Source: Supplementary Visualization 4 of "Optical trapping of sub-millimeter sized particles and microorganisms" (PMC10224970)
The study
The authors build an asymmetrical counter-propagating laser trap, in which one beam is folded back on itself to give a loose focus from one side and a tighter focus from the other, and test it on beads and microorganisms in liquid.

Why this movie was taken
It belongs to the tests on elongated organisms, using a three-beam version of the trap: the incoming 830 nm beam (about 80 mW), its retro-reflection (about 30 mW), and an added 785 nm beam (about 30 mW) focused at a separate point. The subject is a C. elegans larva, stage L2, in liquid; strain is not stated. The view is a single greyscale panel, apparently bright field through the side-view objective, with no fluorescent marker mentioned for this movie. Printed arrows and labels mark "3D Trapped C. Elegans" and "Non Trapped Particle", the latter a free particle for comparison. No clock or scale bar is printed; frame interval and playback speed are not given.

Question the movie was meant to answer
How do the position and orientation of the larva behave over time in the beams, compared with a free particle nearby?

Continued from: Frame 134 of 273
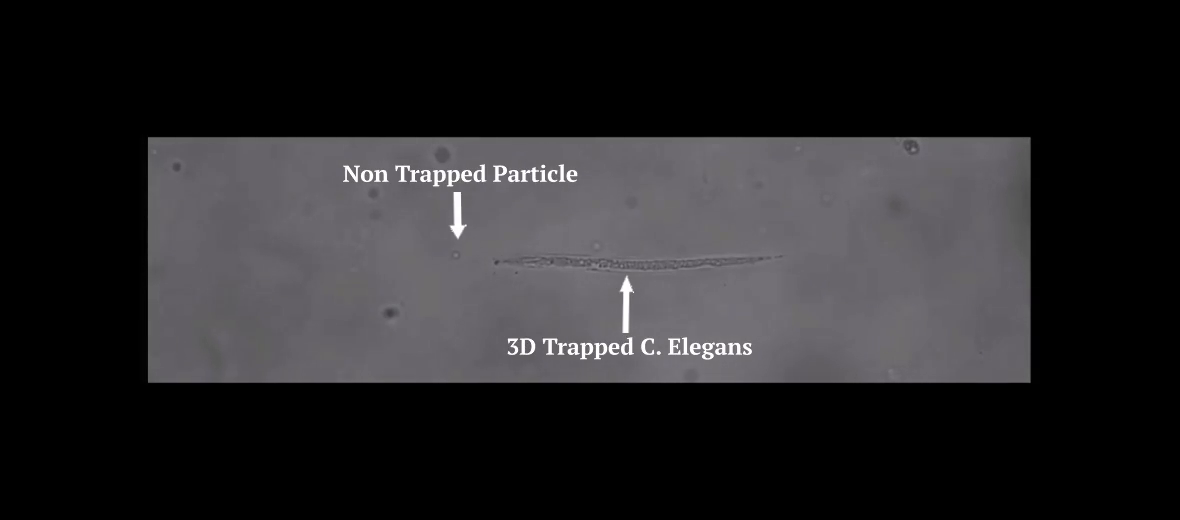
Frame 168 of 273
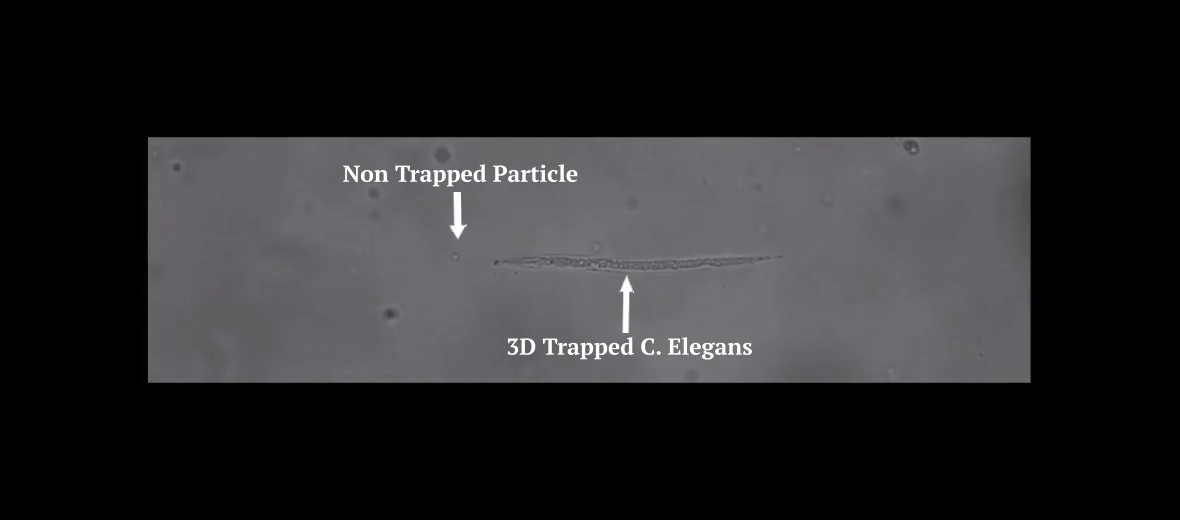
The larva stays quiet for another 34 frames. Its shallow curve and both ends hold their places, and the rows of intestinal granules keep their order and spacing against the cuticle, so the body-wall muscles produce no visible bend, shortening or roll. If playback is near real time, this adds just over a second and brings the quiet spell to about five and a half seconds, making a pause between swimming strokes unlikely. The intact outline and unchanged granules show no gross heat damage, but they can't tell a living, quiescent larva from an immobilized or dead one.

The free particle creeps about a fifth of its width farther from its arrow, which takes it just over one width from where it began. The pale particle beside the mid-body and two of the larger pieces of dark debris move the same way by smaller amounts. Slow settling is the likely cause, though weak flow would look similar. The larva keeps its height while its surroundings shift, as expected if the beams or a surface support it.

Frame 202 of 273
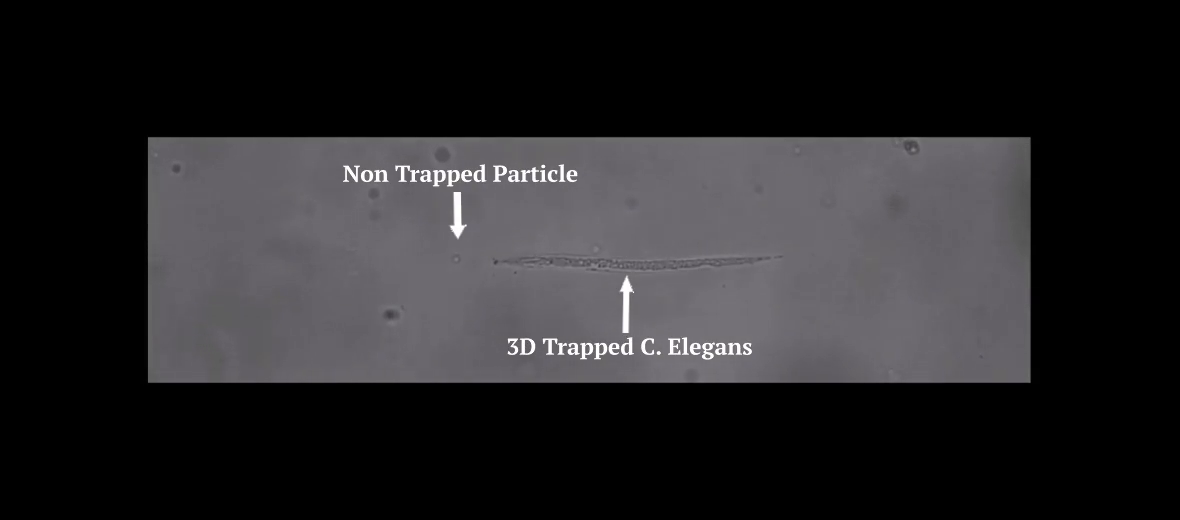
The larva stays quiet and level: its shallow curve, head, tail segments and intestinal granules all hold their places, so the body-wall muscles make no bend or roll. If playback is near real time, the quiet spell is now nearly seven seconds.

The free particle moves another fifth or so of its width from its arrow, and two of the larger dark pieces of debris shift the same way by about half as much. In the same study's other trap movies, free particles also move steadily in this direction, parallel to the cuvette wall where it is in view, while the trapped object stays put. The direction is therefore probably downward and the creep mainly settling.

Worm tissue is denser than water, and paralysed adult worms sink at about 430 µm per second in buffer [PMC8439010]. An unsupported larva would sink more slowly because it is thin, but probably still far faster than this particle. Its unchanged height therefore suggests that the beams support it, unless it rests on a surface or floats in matched medium. Whether its muscles are resting or inactive remains unknown.

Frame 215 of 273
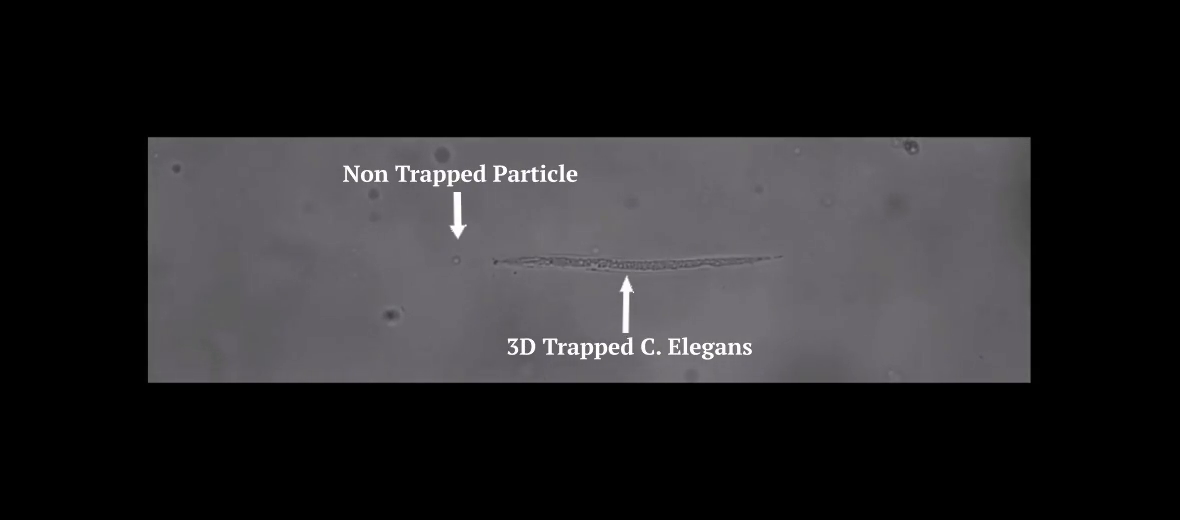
The larva does not visibly change over these 13 frames. Its shallow curve, both ends and the intestinal granules keep their places, so its body-wall muscles make no bend, shortening or roll. At near real-time playback this adds less than half a second, bringing the quiet spell to about seven seconds, and it still cannot separate resting from inactive muscle.

The free particle creeps about an eighth of its width farther from its arrow, and the pale particle beside the mid-body keeps a similar pace toward the larva. The large piece of debris below the level of the head also sinks, more slowly, so there is no floor at the larva's height in that part of the view. This strengthens the sinking argument of the last note: objects above and below the larva settle while it stays level. Attachment to a side wall, or a body closer in density to the liquid than expected, would still explain its level position without the beams.

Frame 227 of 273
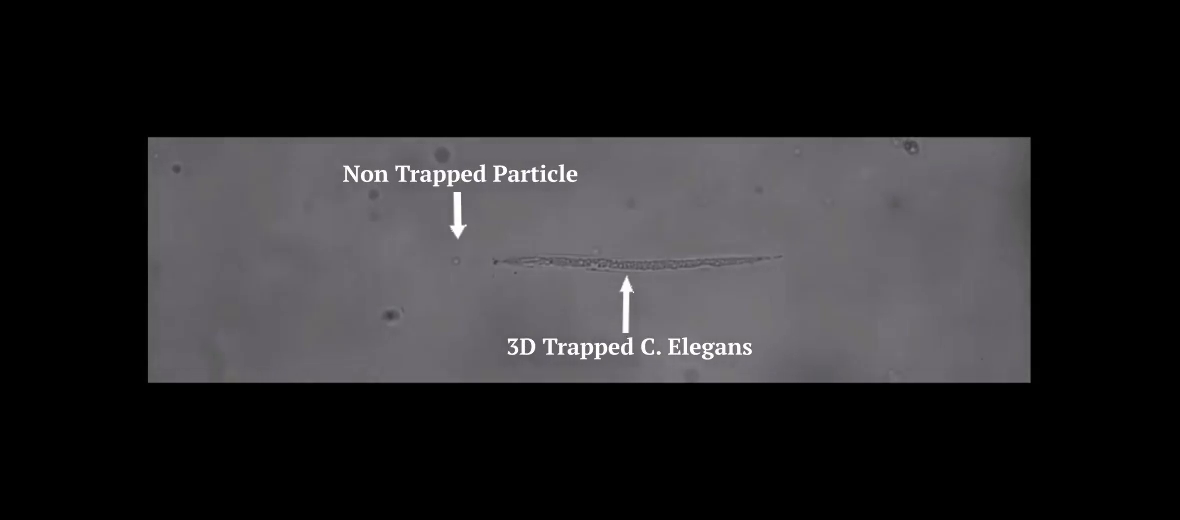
The larva does not visibly change over these 12 frames. Its shallow curve and both ends hold their places, and the intestinal granules keep their order and spacing within the cuticle, so the body-wall muscles make no bend, shortening or roll. At near real-time playback this adds about 0.4 seconds to the quiet spell, still without separating resting from inactive muscle.

A small pale particle just beside the mid-body moves slightly closer to the cuticle, by a fraction of its own width, and the labelled free particle advances by a similar amount in the same direction. Each step is small and falls partly at a video refresh, but both continue the one-way creep of the longer stretches, so a shared slow settling is the likely cause. The pale particle now lies close to the larva's upper flank. The larva beneath it does not give way or turn, which fits a body held in place.

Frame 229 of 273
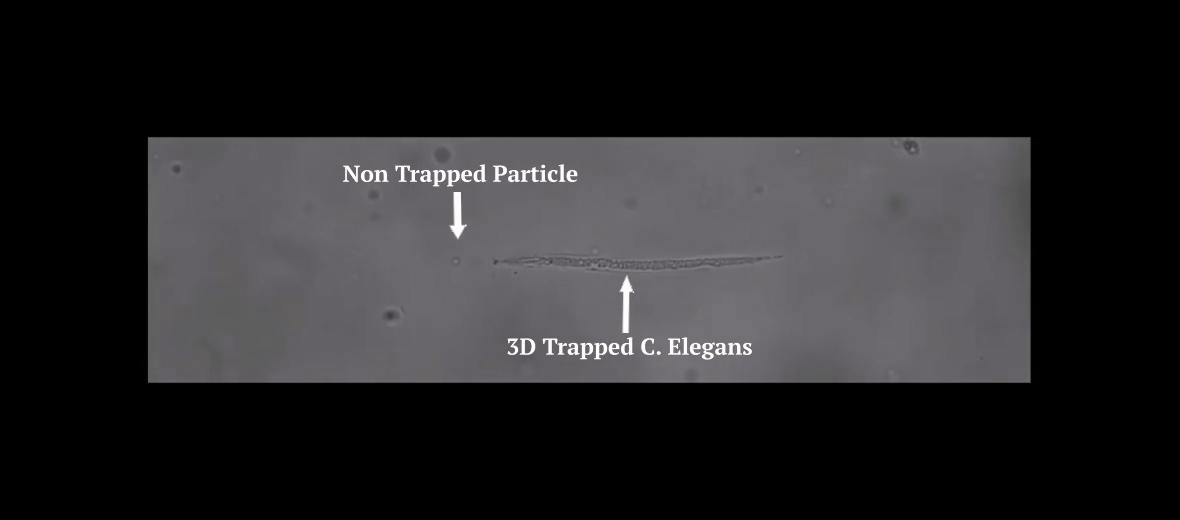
The larva does not visibly change over these two frames. Its shallow curve and both ends hold their places, and the intestinal granules keep their order beneath the cuticle, so the body-wall muscles make no detectable bend, shortening or roll. The step is probably a small fraction of a swimming stroke, so it can't separate resting from inactive muscle.

The pale particle beside the mid-body and the labelled free particle also show no clear step, as expected when their creep would advance them by only a hundredth or two of the free particle's width in this time. A very slight move of the pale particle away from the cuticle is within flicker and does not undo its earlier approach. The strongest change is in smooth background shading far from the larva, where no particle can be followed, so it is not evidence of flow. These two frames leave the case for the beams' hold unchanged.

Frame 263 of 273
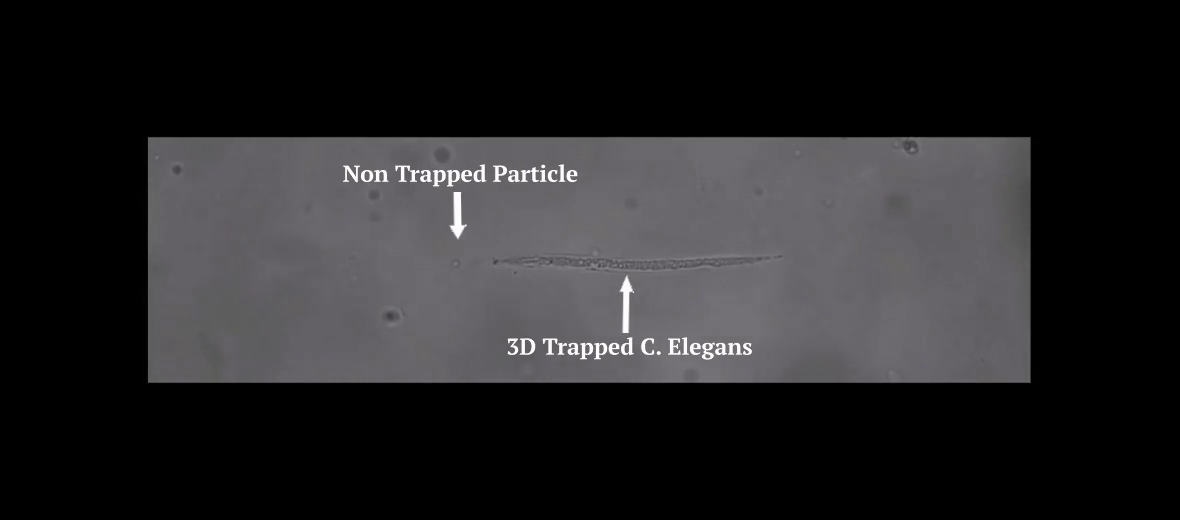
The larva stays quiet and keeps both its place and its heading: the shallow curve, both ends and the rows of intestinal granules hold still, so the body-wall muscles make no bend, shortening or roll. At near real-time playback the quiet spell now approaches nine seconds, far longer than a swimming cycle, though resting and inactive muscle still look alike.

The free particle creeps a further quarter of its width from its arrow, without returning, and two of the larger dark pieces of debris move the same way more slowly. Settling is therefore the likely cause, and the larva does not share it, as expected if the beams support it. The pale particle reaches the larva's upper flank and slows to about half its earlier pace while the free particle does not slow. It is probably coming to rest against the larva, or is being slowed by the drag of liquid squeezed between them or by the trapping light.

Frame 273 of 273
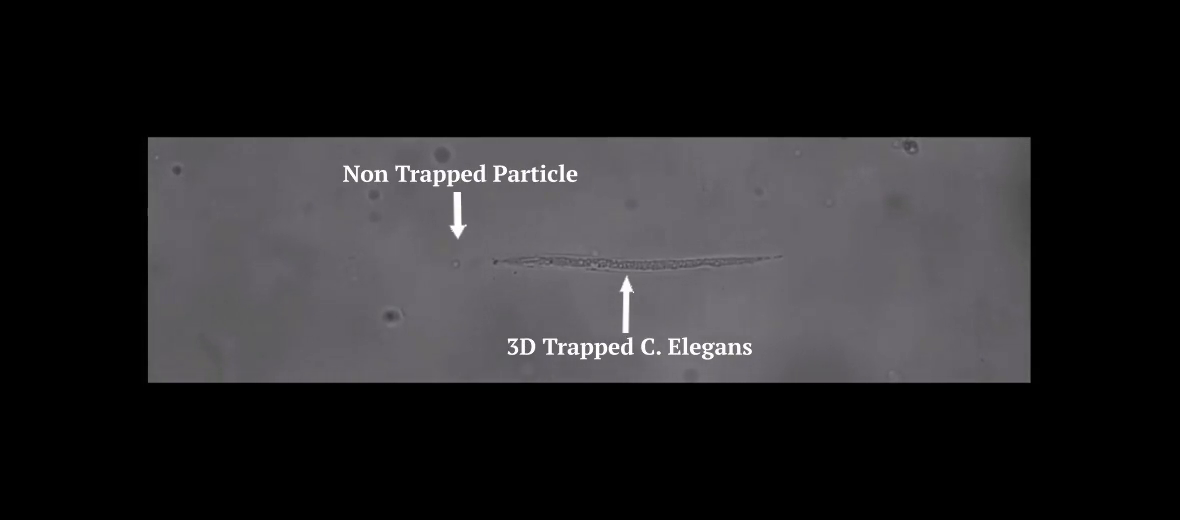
The larva does not visibly change in the closing ten frames. Its curve, both ends and its gut granules stay in place, and the separate dark segments of the tail keep their spacing and angle, so no bend or twitch reaches that end. The free particle makes only a slight further shift, too small to judge over ten frames, and the pale particle stays where it met the larva's upper flank.

Over the whole movie, the larva keeps its height and heading while the free particle moves by nearly two of its own widths and ends level with the larva. The larva's only measurable motion is a slow slip along its own axis of about 0.4% of its length, front and rear together. That is compatible with stable trapping but doesn't prove it; releasing the larva by blocking a beam would be a stronger test. The beams could hold a passive larva, probably at two points that fix its heading, but they are too weak to stop active muscle, so its muscles are most likely resting or inactive.

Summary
An L2 larva is a fluid-pressurised tube bent by antagonistic body-wall muscles. A healthy larva in liquid usually thrashes about once or twice a second. This one kept its shallow curve, height, heading and intestinal granule pattern from frame 1 to 273 (about nine seconds if playback is 30 frames per second, which is not stated). Changes at the tail tip, seen as a faint extension from about frame 40 to 116, were probably visibility changes.

The free particle moved from its arrow at a nearly constant rate, by almost two of its own widths, or about 6% of the larva's length. A pale particle beside the mid-body approached at a similar rate, then slowed after frame 227 as it met the larva's upper flank. Two larger dark pieces of debris sank more slowly, some stayed fixed, and one blurred object rose slightly, so settling probably dominates but some flow or buoyancy is possible. The beams probably held a larva whose muscles were resting or inactive: light of this power gives at most hundreds of piconewtons, while worms can push with tens of micronewtons [PMC8195402].

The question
Largely answered for the plane of view. The larva kept position and orientation while the free particle moved progressively away from its arrow, reaching about the larva's level by frame 273. Frames 1, 123, 202 and 273 show the contrast; neighbouring frames hide it. Free particles move the same way in the study's other trap movies, parallel to the cuvette wall where it is in view, so the direction is probably downward. Paralysed adult worms are known to sink at about 430 µm per second in buffer [PMC8439010], and a thin larva, though slower, should also fall, so its constant height favours optical support. Debris sinking below its level makes a floor there unlikely. Attachment to a side wall or a density-matched body remains possible. Steady granules argue against obvious rolling, but one view cannot prove full three-dimensional confinement. No beam was blocked or moved, so the trap's causal role is not shown.

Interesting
First, the larva made no swimming bend throughout. It could be anaesthetised, heat-impaired, dead, or in one of the rests that worms in liquid are known to take for seconds to hours [PMC7478975]; I am confident of the stillness, not its cause. Test by releasing it, touching it and scoring thrashing, with beam-off controls, calcium imaging of muscle and a heat-shock reporter such as hsp-16.2::GFP.

Second, the larva slipped slowly along its own axis, toward the tail until about frame 100 and then back toward the head, by about 0.4% of its length in all. Front and rear moved together, so this is probably the beams holding it less stiffly along its length than across it, or a power drift between opposing beams, rather than muscle; I am moderately sure of the motion, unsure of the cause. Test by changing the balance of beam powers and tracking the body.

Third, two specks near the presumed head behave differently. A faint one at the head tip sinks by about one free-particle width, while a dark one just below the flank does not sink but slides about 1% of the body length toward the head tip, mostly between frames 100 and 202. The dark speck may be loosely attached to the cuticle or held by light; I am fairly sure of the difference, unsure why. Test by moving the larva with the trap, then releasing it, and checking whether the speck follows.

